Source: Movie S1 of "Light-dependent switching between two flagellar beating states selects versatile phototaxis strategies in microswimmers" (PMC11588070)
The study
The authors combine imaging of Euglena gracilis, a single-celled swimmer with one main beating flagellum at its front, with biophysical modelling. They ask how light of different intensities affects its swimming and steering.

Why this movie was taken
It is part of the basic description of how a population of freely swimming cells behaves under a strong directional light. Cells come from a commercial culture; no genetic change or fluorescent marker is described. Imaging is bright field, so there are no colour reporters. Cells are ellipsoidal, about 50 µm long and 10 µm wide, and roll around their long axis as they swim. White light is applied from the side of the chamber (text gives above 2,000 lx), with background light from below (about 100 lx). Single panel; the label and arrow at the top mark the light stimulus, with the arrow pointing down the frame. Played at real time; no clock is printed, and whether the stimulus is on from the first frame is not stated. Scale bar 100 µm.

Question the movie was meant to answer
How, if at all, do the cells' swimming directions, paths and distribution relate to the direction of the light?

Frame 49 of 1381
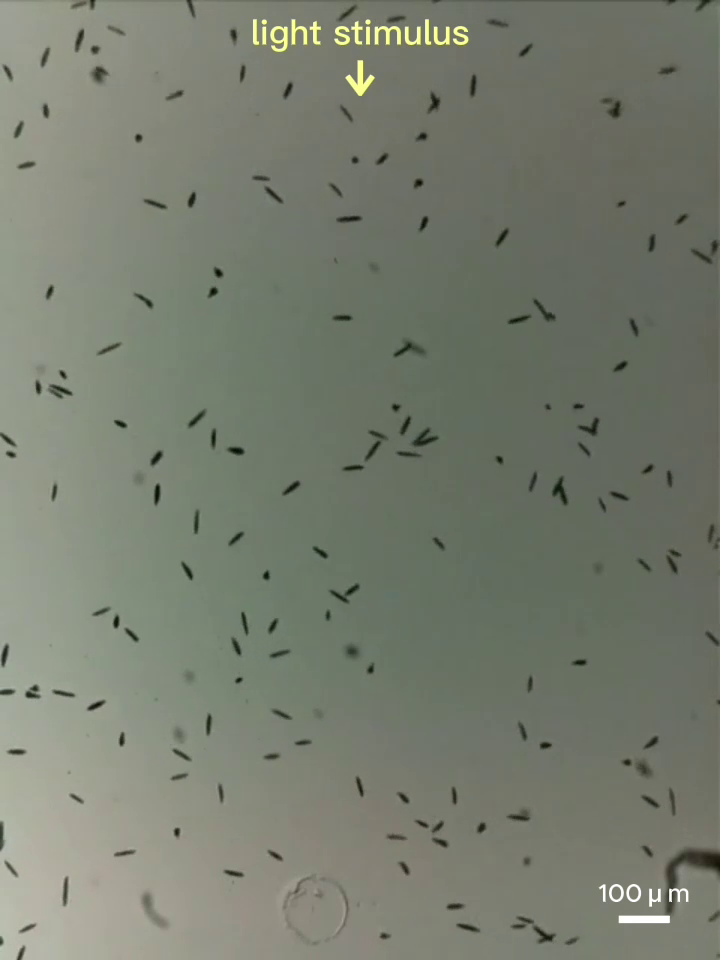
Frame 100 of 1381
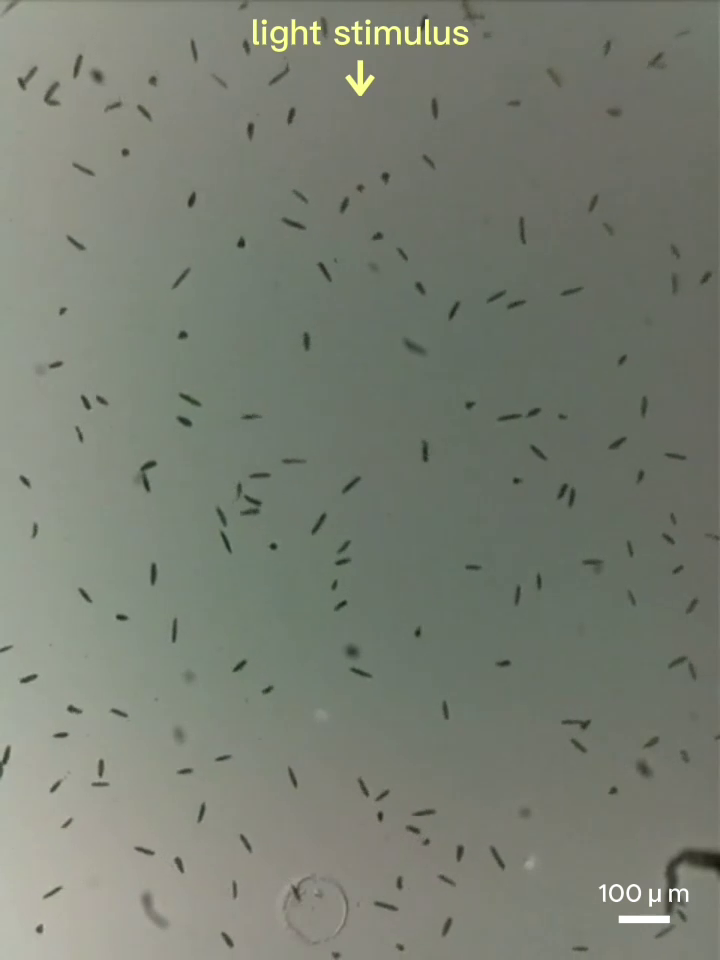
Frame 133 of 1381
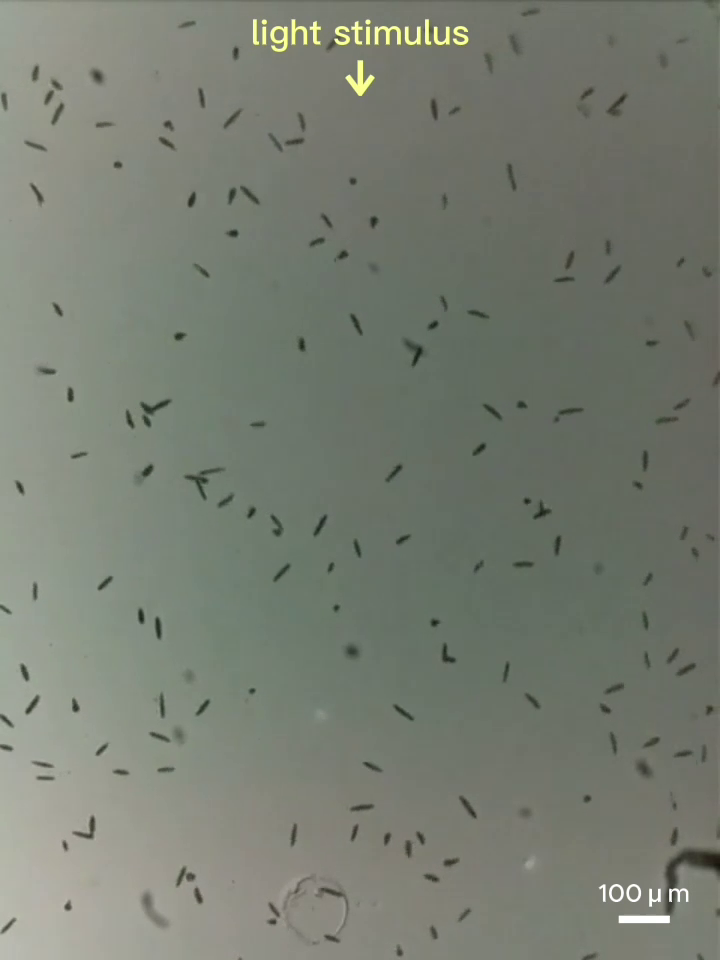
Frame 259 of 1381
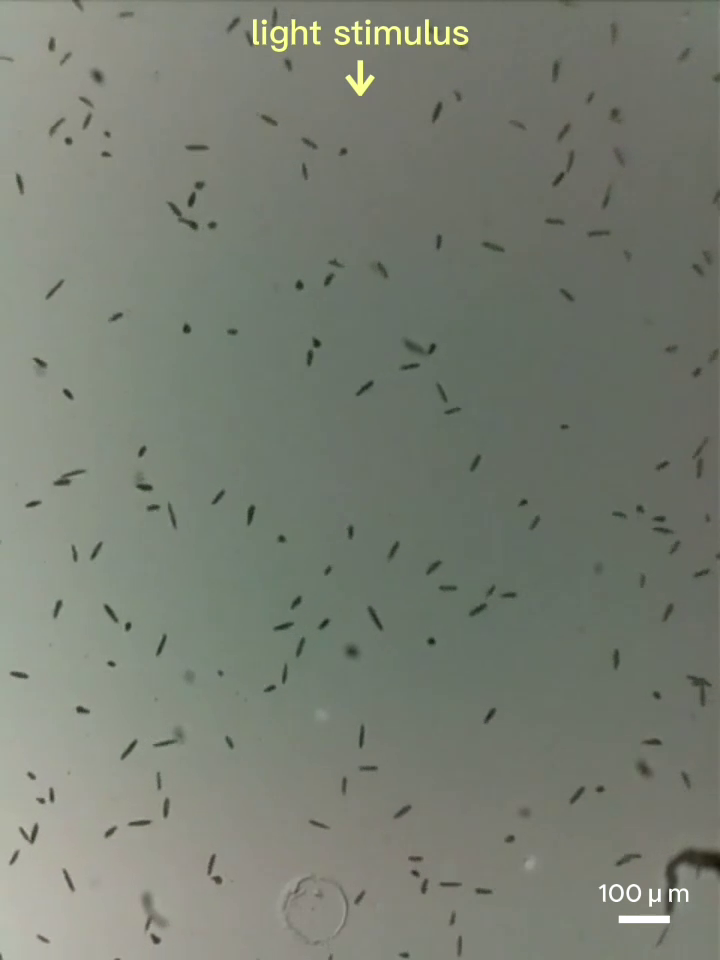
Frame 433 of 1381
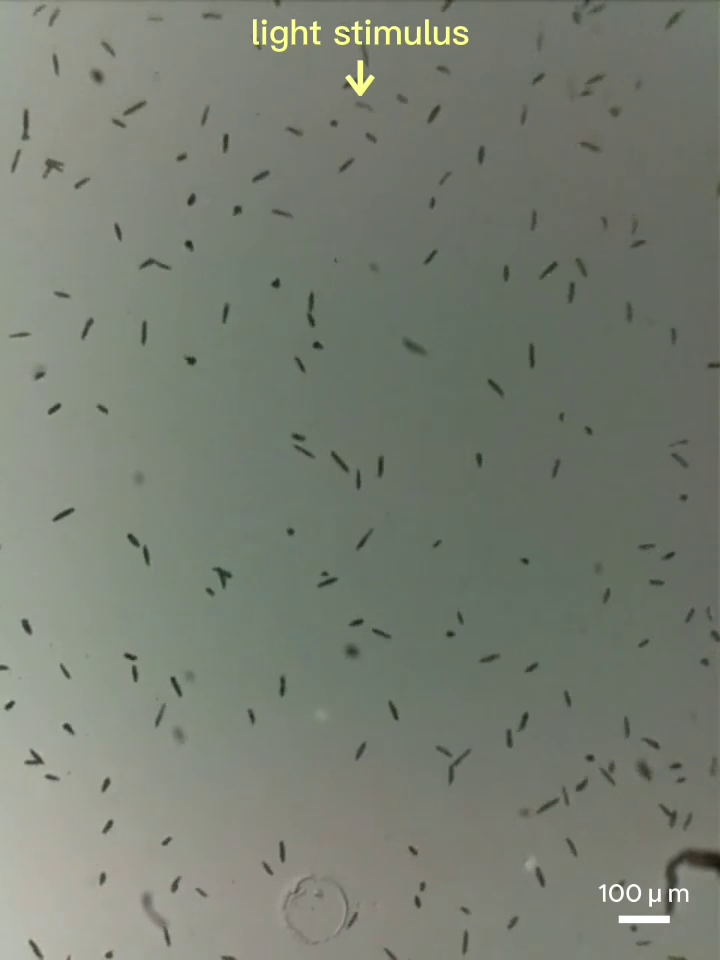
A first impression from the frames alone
Turning in place builds slowly after an abrupt light onset. Side light arrives between frames 49 and 52, yet the share of cells making little headway keeps rising over roughly 200 frames or more, and body axes come to swing two to three times as fast as before light. From other work, a classical step-up photophobic turn is prompt. A slow, spreading build-up suggests signal integration (for example cAMP accumulation), a wide spread of single-cell thresholds, or repeated entry into turning as roll-timed stimulation continues. This is inference; the movie shows only the delay and the spread.

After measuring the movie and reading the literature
Euglena's turning builds slowly after light onset
In one movie, when strong side light came on abruptly, swimming Euglena cells slowed a little and began heading away almost at once, but turning in place became common only over about 240 movie frames and then partly faded although the light stayed on.

What cannot be tested comes first: this is one light step in one movie, with no replicate, no dose series, no view of the flagella and no known frame rate. The time course is seen; its cause is not.

I tracked about 150 cells per frame in Movie S1. The light arrives abruptly: a stuck speck that scatters side light jumps between frames 49 and 52 and then stays level. So a slowly rising lamp does not explain what follows.

Within 6-12 frames some cells slow: 22% of 141 move less than 2 px per step, against about 6% before. Speed recovers only partly. Headings tilt away from the lamp by frames 61-91. Paths stay as straight as before light until about frame 97-112. Only then does turning in place become common: the share making little headway goes from 6% to 30% at frame 292, and axis swing rises 2.2-fold (mean) to 3.2-fold (median), then both fade, axis swing incompletely. The first reader saw the slow part correctly but missed the fast one.

Per cell, 35 of 85 straight swimmers were seen to enter sustained turning, 3 to 486 frames after onset; 50 were lost or ended first. Over frames 64-328, 144 of 302 tracks entered turning. Entry grows 2.6-fold (95% 1.8-3.9); constant rates would settle in about 43 frames and do not fit. This suggests something changing slowly, but several results limit it. The fall in exit rate is mostly early and nearly gone when fitted from frame 112. The middle of the field responds earlier than top or bottom. The 45-cell cohort is biased to slow cells and read 0.13 before light. Direction dependence is clear at 301-571 but weak before and not monotonic later. A mixture of fast and slow cells was not modelled.

The source paper reports prompt switching in held cells, 0.23 s, over 90% switched, then decay; Movie S10 agrees. Those results speak against a generally slow step-up response. Dose, holding or rolling could account for the difference; none is tested. Its figures on free swimmers pool over time. Published cAMP rises by 200 ms, so a slow bulk cAMP rise is not favoured.

What remains new is narrow: in this population, a slow build-up of turning after a fast partial response. Two likely relevant papers were not reachable. The pattern is real in this movie, of moderate interest, and its mechanism is open.

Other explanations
1) Lamp ramp or exposure artefact, about 3%: speck and cells flat after the step. A further small light change at 118-136 is not wholly excluded (about 1% dip).
2) Spread of fixed cell thresholds alone, about 12%: at constant light this sets who responds, not a delay of hundreds of frames; it could widen latencies if added to integration. Not directly tested.
3) Random switching at constant rates from onset, about 10%: model misses the observed curve. Mixed fast and slow cells with constant rates were not modelled and could mimic part of it.
4) Slow bulk cAMP rise, about 8%: published cAMP rises significantly by 200 ms; downstream steps are untested.
5) Cell exchange, crowding or tracking bias, about 7%: the continuous cohort rises too, but long tracks are biased to slow cells.
6) Heating, surface contact, flow, or a light gradient, about 10%: not measured; regional timing differs at 112-142, so a spatial influence is possible.

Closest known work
Nearest, opened: PMC11588070 (source). Same: step-up turning, stochastic switching, adaptation. Different: prompt in held cells at about 5,000 lx. What is left as new is only the time course in free swimmers at >2,000 lx: a rise over about 240 frames after a brief fast phase.
PMC5325543 (opened, passages): blue step-up gives on-site rotation, run/tumble, circular or straight swimming, changing over hours; no second-scale build-up in the passages read.
PMC13024336 (opened, passages): cAMP up by 200 ms, step-up response lost on PAC-alpha knockdown; its velocity-time plot was not seen and could show a similar course.
PMC9986316: abstract only; tracks in patterned light.
Not reached: Tsang 2018 (polygonal swimming, localized spinning) and Ozasa 2019 (photo-shock giving way to phototaxis); either may contain this time course, so the novelty call is provisional.

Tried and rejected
Lamp ramp: rejected by the speck. Camera motion or splice at onset: rejected. Paling harming the axis measure: contrast changes at 52, axis swing stays near baseline to about 100 apart from a brief rise at 58-64. Constant-rate switching: misses the curve. Likelihood ratios about 21 ignored within-cell dependence, so replaced by cell bootstrap. Longer bouts: median only 12 frames (entry 52-142) to 18 (241-391), and window-limited. Initial heading effect: away 0.22 against 0.44 toward, n=8 each at the end, too few.

